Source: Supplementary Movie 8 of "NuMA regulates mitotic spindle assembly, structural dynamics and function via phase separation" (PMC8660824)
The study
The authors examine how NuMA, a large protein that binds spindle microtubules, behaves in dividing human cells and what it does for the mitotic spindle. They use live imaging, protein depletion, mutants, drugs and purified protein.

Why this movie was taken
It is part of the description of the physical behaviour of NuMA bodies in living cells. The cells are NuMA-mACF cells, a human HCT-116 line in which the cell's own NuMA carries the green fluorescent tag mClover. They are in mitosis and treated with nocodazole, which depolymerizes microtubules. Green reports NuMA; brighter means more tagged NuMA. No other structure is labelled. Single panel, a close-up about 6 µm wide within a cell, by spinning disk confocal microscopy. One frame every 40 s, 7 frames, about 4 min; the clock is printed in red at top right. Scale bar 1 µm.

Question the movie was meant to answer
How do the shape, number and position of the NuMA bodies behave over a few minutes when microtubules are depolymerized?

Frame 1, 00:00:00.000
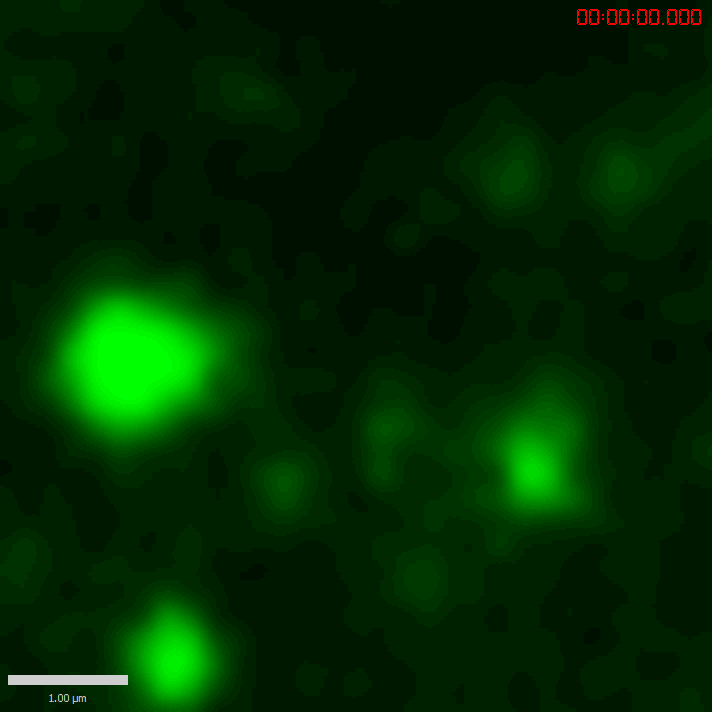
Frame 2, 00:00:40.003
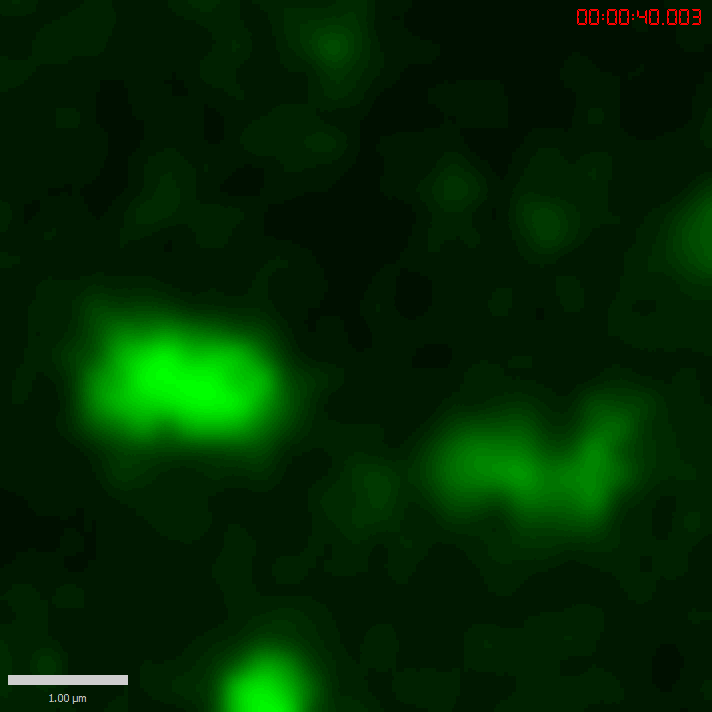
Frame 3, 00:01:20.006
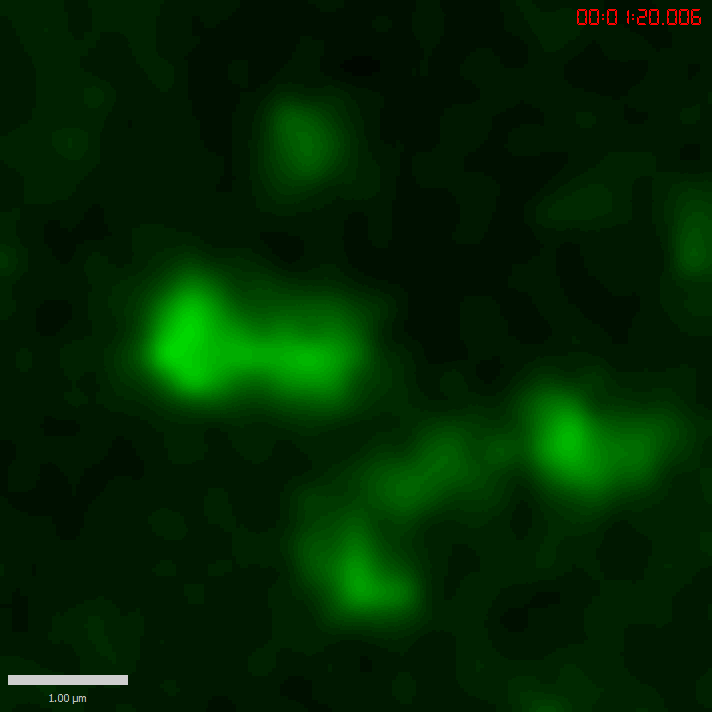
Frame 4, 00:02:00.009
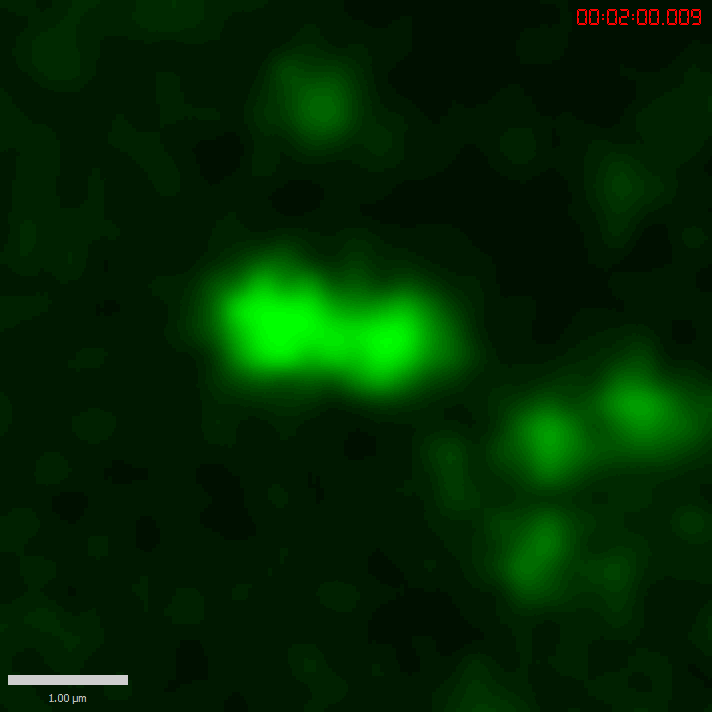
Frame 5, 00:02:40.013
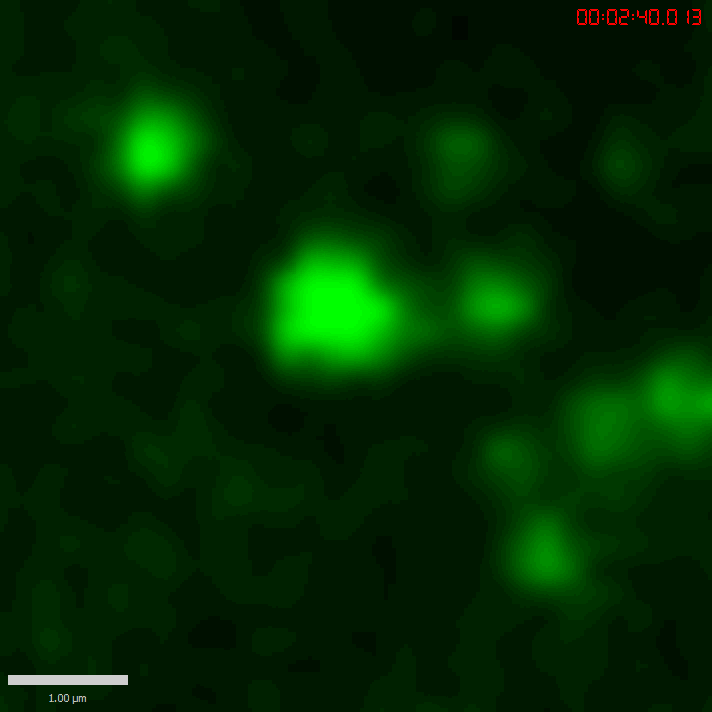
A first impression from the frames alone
A NuMA body stretches and appears to divide unequally with microtubules depolymerized. Seen: the body goes from compact to bilobed to a dumbbell, and is still joined at 2:00. At 2:40 there is a near-equiaxed mass plus a dimmer separate body on the same axis. Known: surface tension alone rounds an isolated liquid droplet and does not split it. Inference: an outside force pulled it apart (flow, actomyosin, residual microtubules with motors, or attachment to moving chromosomes). Alternatively, two stuck bodies that first overlapped in depth turned and came apart. The smaller product carries less signal than the smaller lobe did, so the accounting is incomplete.

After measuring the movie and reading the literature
NuMA body elongates and parts; paper calls fission
In one event, a bright NuMA body in a nocodazole-treated mitotic cell becomes two-lobed and ends up beside a smaller body; the source paper already shows this as droplet fission, but the images cannot tell true splitting from stuck bodies rearranging, and the drug dose used is reported to leave some microtubules.

The tests that would settle this (z-stack, fast frames, half-body bleaching, a microtubule label in the same cell) cannot be run on this movie. What follows concerns one body in one cell.

Seen: in a mitotic cell in nocodazole, the largest NuMA body is compact, then two-lobed at 1:20 and 2:00, then from 2:40 a rounder mass beside a smaller one. Aspect ratio goes 1.15, 1.69, 2.39, 2.28, 1.17, and the two peaks are present in frame 3, which has no saturated pixels.

Less secure: that one body divided. The lobes stay 0.94 µm apart in frames 3 and 4 with no thinning neck; the smaller part then drops from 38% to 15% of the signal, rises to 28% and ends at 18%; the peak distance goes 1.31, 1.54, 1.21 µm. The pair is still joined faintly at 2:40 and again at 4:00. The large mass at 2:40 is better described as two near-equal parts, which none of six round-body controls showed. This fits a lobe that mostly rejoined or turned behind its partner. Against that reading, a saturation-aware fit keeps the total almost constant, 4570k to 4467k, as true scission would. But totals swing 20-30% without a split, and bright bodies sometimes lack a partner in the next frame (2 of 15 body-steps here, 1 of 8 in Movie 7, at the wide limit). I give rearrangement 0.5, scission 0.3, a newcomer 0.2.

The event is not new. The caption calls it fission, Fig. 2d prints it, and the text says droplets behave 'purely like liquid drops'. None of three other movies opened shows a second clear case; the one HeLa series in Supplementary Fig. 2c starts with a small neighbour present.

Cause is untested. Surface tension alone would not split an isolated drop (established knowledge), so the first reader's doubt is reasonable. Residual microtubules are plausible: in Movie 4, one other cell, tubulin dye at NuMA bodies climbs from 60.8 to 90.9 while displaced positions stay near 60. The authors read this as tubulin loading at 100 ng/ml nocodazole. But those bodies draw together, which is not evidence of being pulled apart, and the dye may stabilize microtubules.

PMC12669695, which I opened, already reports that this dose leaves microtubules and that the bodies do not form at higher dose. What remains is only a closer measurement of one printed event.

Verdict: shape change confirmed; division and its cause undecided; main caveat published.

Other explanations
1. True unequal scission of one continuous body (0.3). For: common axis; fitted total nearly constant; peak distance grows to 1.54 µm in frame 6. Against: smaller product far dimmer than smaller lobe; two-part frame-5 mass; re-approach in frame 7.
2. Lobes coalesced and an unrelated neighbour entered the plane (0.2). For: two-part frame-5 mass; another bright body appears and vanishes at frame 5; unmatched bright body-steps 2 of 15 and 1 of 8 at the wide limit. Against: neighbour lies on the lobe axis; fitted total did not rise by its 1007k, though totals are noisy.
3. Spontaneous splitting of a simple liquid drop (within 1, unlikely as worded): surface tension opposes it (established knowledge); no experiment here excludes an outside force.
4. Actomyosin, flow or chromosome motion: untested.
5. Pure artefact: rejected for the shape change, which is present in unsaturated frame 3.

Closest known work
PMC8660824 (opened, source): same event, same frames, called fission.
PMC12669695 (opened, EMBO J 2025; text only): disputes the liquid-condensate reading; 100 ng/ml nocodazole leaves microtubules, and NuMA condensates do not form above 1.5 µM, in fixed HeLa. Mentions fusion; fission not mentioned in the passages read. Left as new: only the frame-by-frame signal and composition measurements of this one event.
PMC11623564 (opened, passages): cites NuMA phase separation; no fission found.
Abstract only: PMC9758202, hexanediol and classical FRAP do not distinguish phase separation from clustered binding sites; PMC10191439, interfacial tension alone does not describe stress granules; PMC8514506, viscoelastic fusion.

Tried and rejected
Signal conservation as a decider: clipped sums and fitted totals disagree, totals swing 20-30%. Extra-component fit alone: it also lowers misfit on round bodies by 9-27%, so only the larger, balanced frame-5 result counts, and frame 1 was set aside for saturation. Phase-correlation drift correction: unreliable. Pair tracking in Movie 4: too crowded at 40 s. Movie 6 as a fast control: dissolves. Raw tubulin-NuMA correlation in Movie 4: confounded early by nuclear exclusion, replaced by displaced controls. Spread with a varying number of bodies: repeated with a fixed 25, trend held. Nearest-neighbour distance on the fixed 25 also fell, 1.49 to 1.18 µm: the bodies come together overall, which does not favour a general pulling apart.

